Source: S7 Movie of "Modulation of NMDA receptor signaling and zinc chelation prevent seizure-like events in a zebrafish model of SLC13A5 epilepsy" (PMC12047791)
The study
The authors made zebrafish with loss-of-function mutations in slc13a5a and slc13a5b, the two counterparts of the human citrate transporter gene SLC13A5. They examine brain and behaviour in the larvae, and test whether NMDA receptor signalling and zinc play a part.

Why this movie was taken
It is the control for tests of an NMDA receptor blocker (memantine) and of grin1a;grin1b knockdown. It shows the midbrain of a live 3-day-old double mutant larva (5a-/-;5b-/-) given only vehicle (0.5% DMSO) or a control morpholino; the caption does not say which. Neurons carry the calcium sensor H2B-GCaMP6s (green, brighter when calcium rises). The larva was raised in PTU to prevent pigment, immobilised with α-bungarotoxin and tricaine, and embedded in agarose. One panel, a single confocal plane, 10X; recordings were made at 9.6 frames per second for about 5 min. The file has 360 frames, so real time per frame is uncertain. No clock or scale bar is visible.

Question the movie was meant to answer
Does calcium signal in individual midbrain neurons change over time in this control-treated mutant, and if so where, how often and how strongly?

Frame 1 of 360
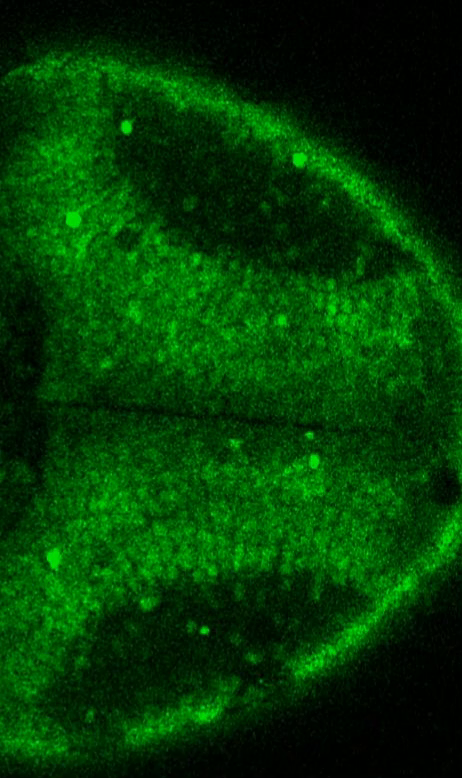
The optic tectum, the main visual centre of the larval midbrain, is seen here as two lobes separated by the midline. H2B-GCaMP6s sits in nuclei, so the densely packed periventricular neurons form the broad speckled bands flanking the midline. The lateral neuropil, where their dendrites meet retinal and other axons, stays dark apart from scattered nuclei, so synaptic activity there is not directly reported. The signal along the outer margin may include skin or autofluorescence.

When a tectal neuron fires, calcium enters through voltage-gated channels and NMDA receptors and spreads to the nucleus, so the sensor gives a slow, smoothed readout of firing. The citrate transporter normally imports citrate into cells. Without it, extracellular citrate could build up and bind zinc, which normally restrains NMDA receptors; that is the hypothesis behind the blocker and knockdown tests. This control leaves NMDA signalling intact, although tricaine blocks sodium channels and may damp firing.

At this moment most nuclei are dim and similar, with no sign of a tectum-wide discharge. A few isolated cells in both lobes, including some in or beside the neuropil, are much brighter. They may be firing, or may be unhealthy or strongly expressing cells with steady signal; only their change over time can separate these.

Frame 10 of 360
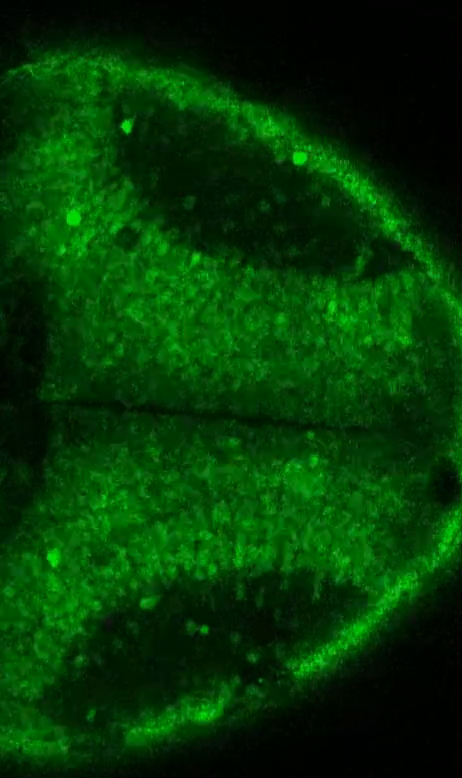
One neuron close to the midline is coming down from a calcium rise that began before the movie did. Its nucleus, among the brightest at the start, has lost about a third of its excess signal by now and still stands clear of the slightly brighter patch of neurons around it. After firing stops, pumps and exchangers clear calcium from the cell, and nuclear calcium and the slow sensor follow over seconds. So gradual a decay would fit about 0.8 s per file frame, if the file spans the full 5 min, but this is a guess.

Two smaller spots nearer the midline dim too, and so do a dozen or more faint nuclei scattered through both lobes, mostly within the first few frames. Many cells settling together at the start could mean that the laser switching on briefly excited them; early bleaching or a small shift of the tissue could also contribute.

The brightest cells, beside the neuropil and at the outer margin, stay bright. They sit close to the display ceiling, so small changes would not show, but strong expression or poor health remains likelier than a burst. Neither lobe shows a synchronous discharge.

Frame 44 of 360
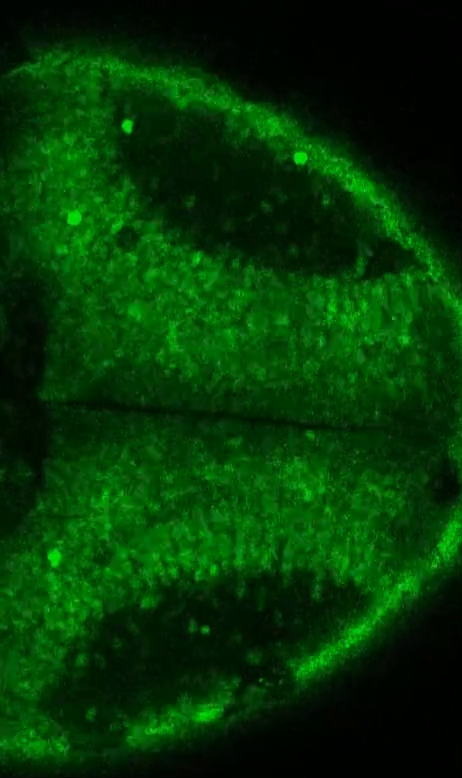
Tectal neurons now show whole calcium rises, not only decays. In the lobe opposite the first cell, a neuron in the cell layer toward the tapering end of the tectum brightens from about frame 29, peaks near frame 36 at about 35% above its baseline, and is back by about frame 43. A second, closer to the midline, climbs from about frame 33 and is near its peak, about a third above baseline, as the interval ends. A weaker rise passes through a cell bordering the midline around frame 28. Each probably reports a short burst of spikes that lets calcium in faster than the cell clears it.

The first neuron near the midline completes its decay, reaching baseline at about frame 34 without a new rise. The patch around it persists, which suits denser or stronger expression.

A nucleus at the inner edge of that lobe's neuropil dims only slightly and gradually, with no clear end to the fall, so bleaching or a small focus shift explains it better than calcium clearance.

As the interval closes, two neurons deeper in the first cell's lobe also begin to brighten. The activity is sparse and cell by cell, with no shared discharge.

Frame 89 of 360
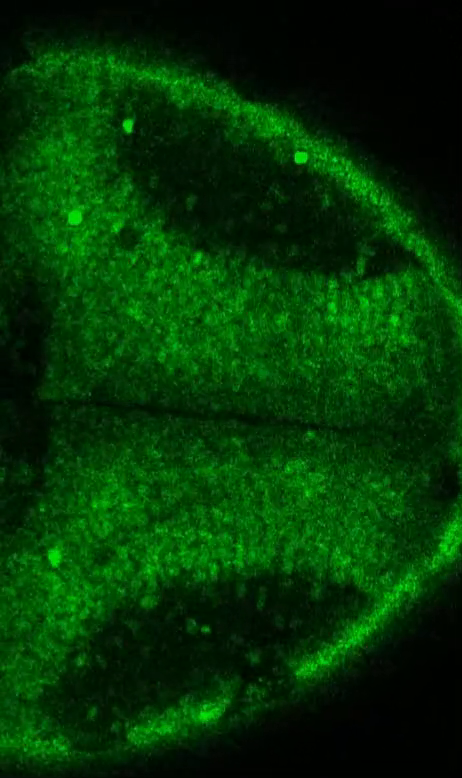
Single tectal neurons keep firing in turn. Two neurons in the cell layer of the first cell's lobe rise together, peaking near frames 50 and 56 at about 40 to 50% above baseline, and both are back by about frame 74. They lie several cell widths apart, so their overlap could reflect a shared input, but two cells can easily coincide by chance. A cell bordering the midline in the other lobe peaks near frame 61. In that same lobe, a neuron toward the tapering end starts up at about frame 76 and is still high, more than half above its baseline, as the interval ends.

These events last roughly 15 to 20 frames at half height. That is about 12 to 18 s if the file spans 5 min, long enough for a train of spikes seen through a slow nuclear sensor.

The first midline neuron does not fire again, and the compact bright nuclei beside the neuropil and at the outer margin hold their level. Tricaine clearly has not silenced this tectum; in wild-type larvae one day older, it did not significantly lower tectal activity (PMC11458748).

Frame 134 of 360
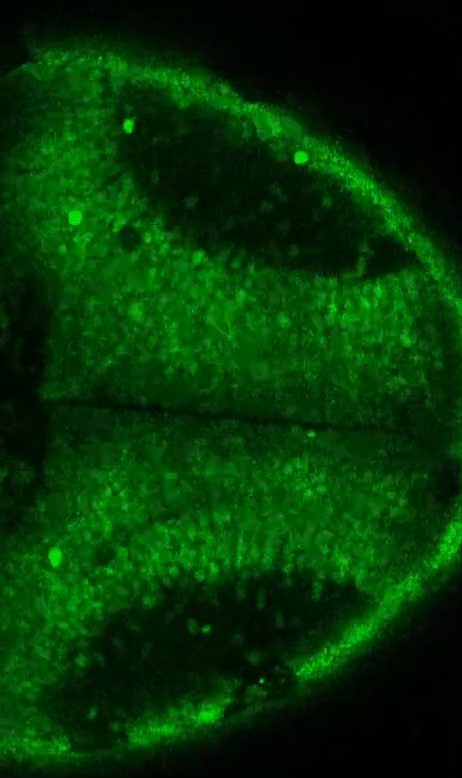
Tectal firing is strongest yet in this stretch, still one cell at a time. The neuron toward the tapering end that was already rising peaks near frame 91, about 65% above baseline, and is back by frame 102. A neuron at the same end of the other lobe then gives a brief rise, peaking at frame 107 at nearly 60%. A third, in the cell layer closer to the neuropil, stays raised by about a third from roughly frame 100 to 123, which suggests prolonged or repeated spiking. A fourth, just beside the midline, peaks at about frame 127, two thirds above baseline, and is falling at the end.

The steep rises and full returns within fixed nuclei are what bursts of spikes followed by calcium clearance should give; neither bleaching nor drift would brighten a single nucleus and then restore it. No rise spreads visibly to neighbours, so this is not a travelling discharge.

The modestly brighter patch of nuclei near the midline keeps a constant contrast with its surroundings, favouring expression or packing over shared firing. The persistently bright cells hold steady, though they are near the display ceiling and could hide changes.

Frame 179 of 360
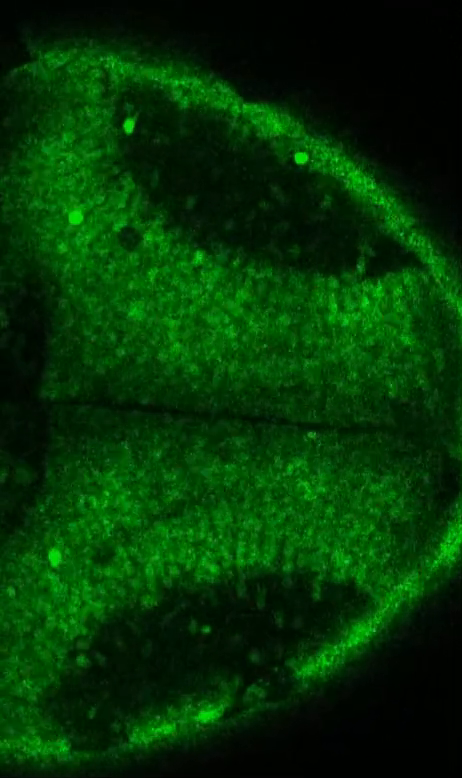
The tectum passes into a weaker phase. The neuron beside the midline finishes its decay by about frame 139. After that, rises reach only about 20 to 25% above baseline: one near frame 147 in the first cell's lobe, and two near frames 163 to 165 in the other lobe. Another neuron in that lobe, toward the tapering end, begins to climb at about frame 164 and is still raised at the end. Fewer spikes per burst would give such small nuclear signals, but cells slightly out of the focal plane would too.

Because these events involve different nuclei in both lobes and overlap little, they look like independent local firing, not a network burst. No cell that fired strongly before is seen firing strongly again, so each neuron's own rate is probably low.

The small group of periventricular nuclei near the midline remains slightly brighter with no rise and decay. The brightest isolated cells hold their level and both lobes keep a similar baseline, which argues against gradual calcium loading across the tectum in this plane.

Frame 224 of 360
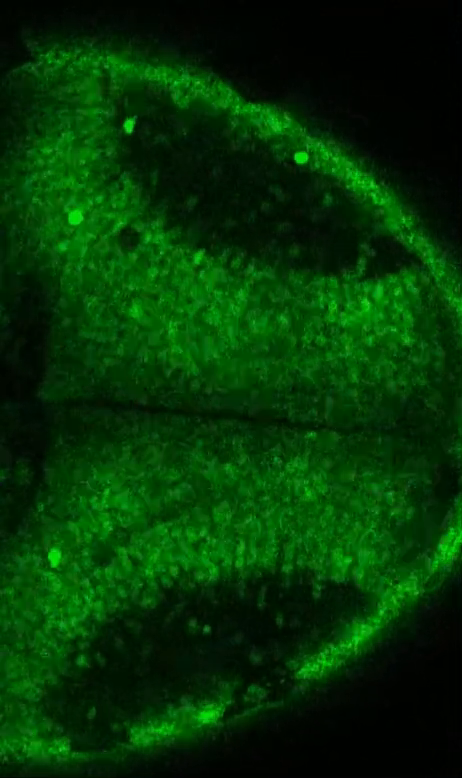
Tectal activity stays modest. The neuron toward the tapering end that was already climbing peaks near frame 182, about a third above baseline, and is back by about frame 192. A cell in the same lobe rises by about a fifth near frame 199. Two more do so near frame 222, one in each lobe, and a further pair is just starting to brighten at the end. All are single nuclei that return or begin to return toward baseline, so weak bursts of firing remain the likeliest reading, though rises this small are near the limit of what the compressed image can show.

The cells active here are mostly new ones. Activity therefore appears to pass among many neurons, each firing rarely, instead of repeating in one driver cell.

The small group of periventricular nuclei near the midline keeps the same modest contrast with its neighbours, which further favours sensor expression or packing over shared firing. The largest bright cells also hold their level, and none visibly swells, fragments or disappears.

The recording cannot say whether NMDA receptors drive these rises; that needs the blocked larvae.

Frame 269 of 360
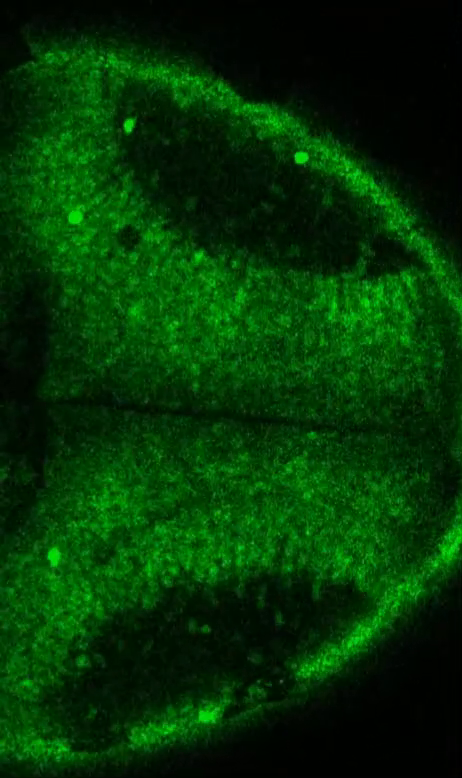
Tectal firing picks up again toward the end of this interval. Two neurons in opposite lobes give small rises, about a quarter above baseline, that peak almost together near frame 226. Then three rises overlap in the first cell's lobe. A neuron beside the midline climbs slowly from about frame 246 to a peak near frame 267, over a third above baseline. Another nearby peaks at about frame 265. A cell just beyond the broad end of the neuropil is raised from about frame 257. Such overlap is no more than expected by chance for events of this number and length, so it does not yet show linked firing.

The slow climb of the midline-side neuron suggests spikes accumulating calcium over many frames, unlike the quick rises seen earlier.

In other work, groups of tectal neurons fire together spontaneously from 4 days on (PMC8075578). Nothing that organised appears in this 3-day plane. The scattered nuclei in the neuropil show no clear rise against their dark background, and the modest patch near the midline keeps its contrast.

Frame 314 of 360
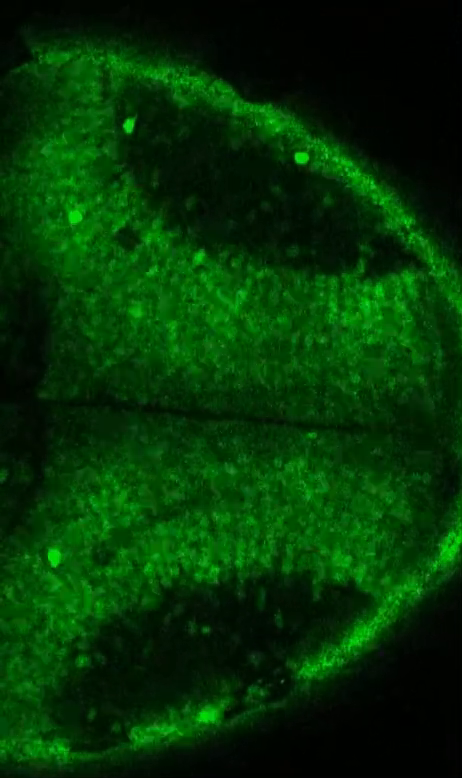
A neuron bordering the midline now gives the strongest rise whose beginning can be seen. Its nucleus starts up at about frame 266, nearly doubles its baseline by frame 277, and is back by about frame 287, a burst of calcium entry followed by clearance. Cells beside it along the midline had smaller rises much earlier, so this row of neurons is active but not in step. The slow riser in the opposite lobe falls to baseline by about frame 279, and the cell beyond the broad end of the neuropil stays raised, with a second hump, until about frame 295. Another neuron in the cell layer rises by about 40% near frame 301 and recovers within some ten frames.

A nucleus at the inner edge of the neuropil stands out a little more, but it has brightened slowly over a long stretch, which suits a small focus change better than firing.

At half height the rises last about 7 to 20 frames. If the frames were consecutive at 9.6 per second, that would be about 0.7 to 2 s, quick for a nuclear sensor: nuclear GCaMP3 takes about 2 s just to halve after ten spikes (PMC4244806). The longer scale is therefore favoured, and this control clearly has events that an NMDA receptor blocker could reduce.

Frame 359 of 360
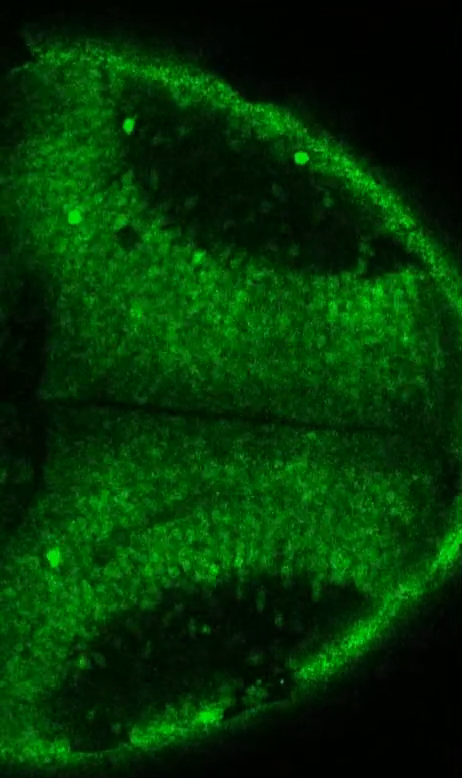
The tectum ends the movie active. A cell just beyond the broad end of the neuropil rises by about half near frame 323 and is back within about ten frames. In the opposite lobe, a cell-layer neuron climbs from about frame 335 to a peak near frame 353, over 40% above baseline, and is still raised at the end. That neuron had shown two much smaller rises, near frames 117 and 222, so it is the best candidate for repeated firing in one cell.

Across the movie about two dozen single-cell rises appear after the first frames, scattered over both lobes. Most last about 14 frames at half height, about 12 s if the file spans 5 min, and no tectum-wide discharge occurs. That is sparse, largely unsynchronised firing by many neurons.

The brightest cells stay steady throughout, still favouring strong expression or poor health, though near-ceiling display could hide changes. A smaller bright nucleus inside the neuropil has instead faded slowly since the start, too gradually for a burst. This control alone cannot show whether the mutant is hyperexcitable or whether NMDA receptors drive the rises.

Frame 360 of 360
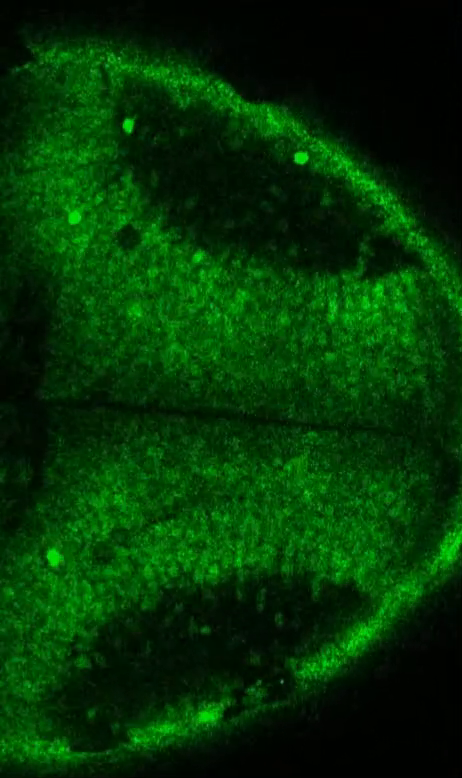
The tectum does not visibly change over this last single-frame step. Nuclear calcium reported by H2B-GCaMP6s could hardly rise and clear in so short a time (about 0.8 s if the file spans 5 min, 0.1 s if the frames are consecutive), so the step adds almost no information about firing. The fine grain shifts across both lobes and along the outer margin together, which points to noise and compression rather than neurons acting together.

The cell-layer neuron that rose last is still above its baseline, so its decay is cut off by the end of the recording. The small nucleus beside the midline, the bright isolated nuclei and the modestly brighter patch near the midline are unchanged. The movie's evidence for changing calcium is therefore a series of single-neuron rises spread over both lobes and the whole recording, plus the decay of the first midline cell.

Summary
Tectal neurons admit calcium when they fire. Calcium reaches the nucleus, where H2B-GCaMP6s reports a slow, smoothed version of firing. The cell bodies lie in periventricular bands beside the midline, and their dendrites lie in the neuropil, which the sensor largely misses. NMDA receptors could contribute to the calcium, and loss of citrate transport may release them from zinc inhibition, but this movie alone does not test that.

At frame 1 several nuclei stood out. One near the midline decayed to baseline by about frame 34 (28 s if the file spans 5 min). From then on single neurons in both lobes rose and recovered, one or a few at a time, up to the last frame. The lobes never discharged together. A few very bright cells stayed steady near the display ceiling. Tricaine did not silence this tectum.

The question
Yes. After the opening frames, 27 single-nucleus rises exceed 20% of baseline, and no equivalent falls do. They are scattered through both lobes, from the midline to the neuropil's edge and beyond its broad end. Strong ones peak at frames 91, 107, 127, 277 and 323, at about 50 to 90% above baseline as displayed; the weakest are near the detection limit. They last about 14 frames at half height (12 s if the file spans 5 min, 1.5 s if frames are consecutive; the slow sensor favours the first). That gives about 5 to 6 rises per minute in this plane on the longer scale. Few cells repeat: one has small rises near frames 117 and 222 and a larger one at 353. Overlap between cells is no more than chance. The tissue shifts slightly, mostly before frame 90, so slow early fades are less certain than the rises.

The same measurement finds 9 rises in the memantine movie and 16 in the grin1a;grin1b knockdown movie, with similar brightness and area. That direction fits NMDA receptor involvement, but each is one larva. The wild-type movie is too dim to compare fairly.

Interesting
1. The bright cell at one end of the neuropil is round at frame 1 but has a tapered tip by frame 179, which persists. It could be a dying neuron, or debris held by a microglial cell. Confidence is low, since focus drift could do this. Test with a microglial reporter, a cell-death stain and sibling controls.

2. Many faint nuclei fade within the first few frames, and the wild-type, memantine and knockdown movies also start this way. Neurons may respond to the laser switching on, then settle; early bleaching is the alternative. Confidence is low. Test with a dark adaptation period, repeated laser onsets and two-photon imaging.

3. Round dark gaps in the cell layers persist, the clearest beside one neuropil (frames 1 to 360). They could be vessels in cross-section or cells lacking sensor. Confidence is moderate that they are real structures, low on identity. Test with a vessel reporter and a z-stack.

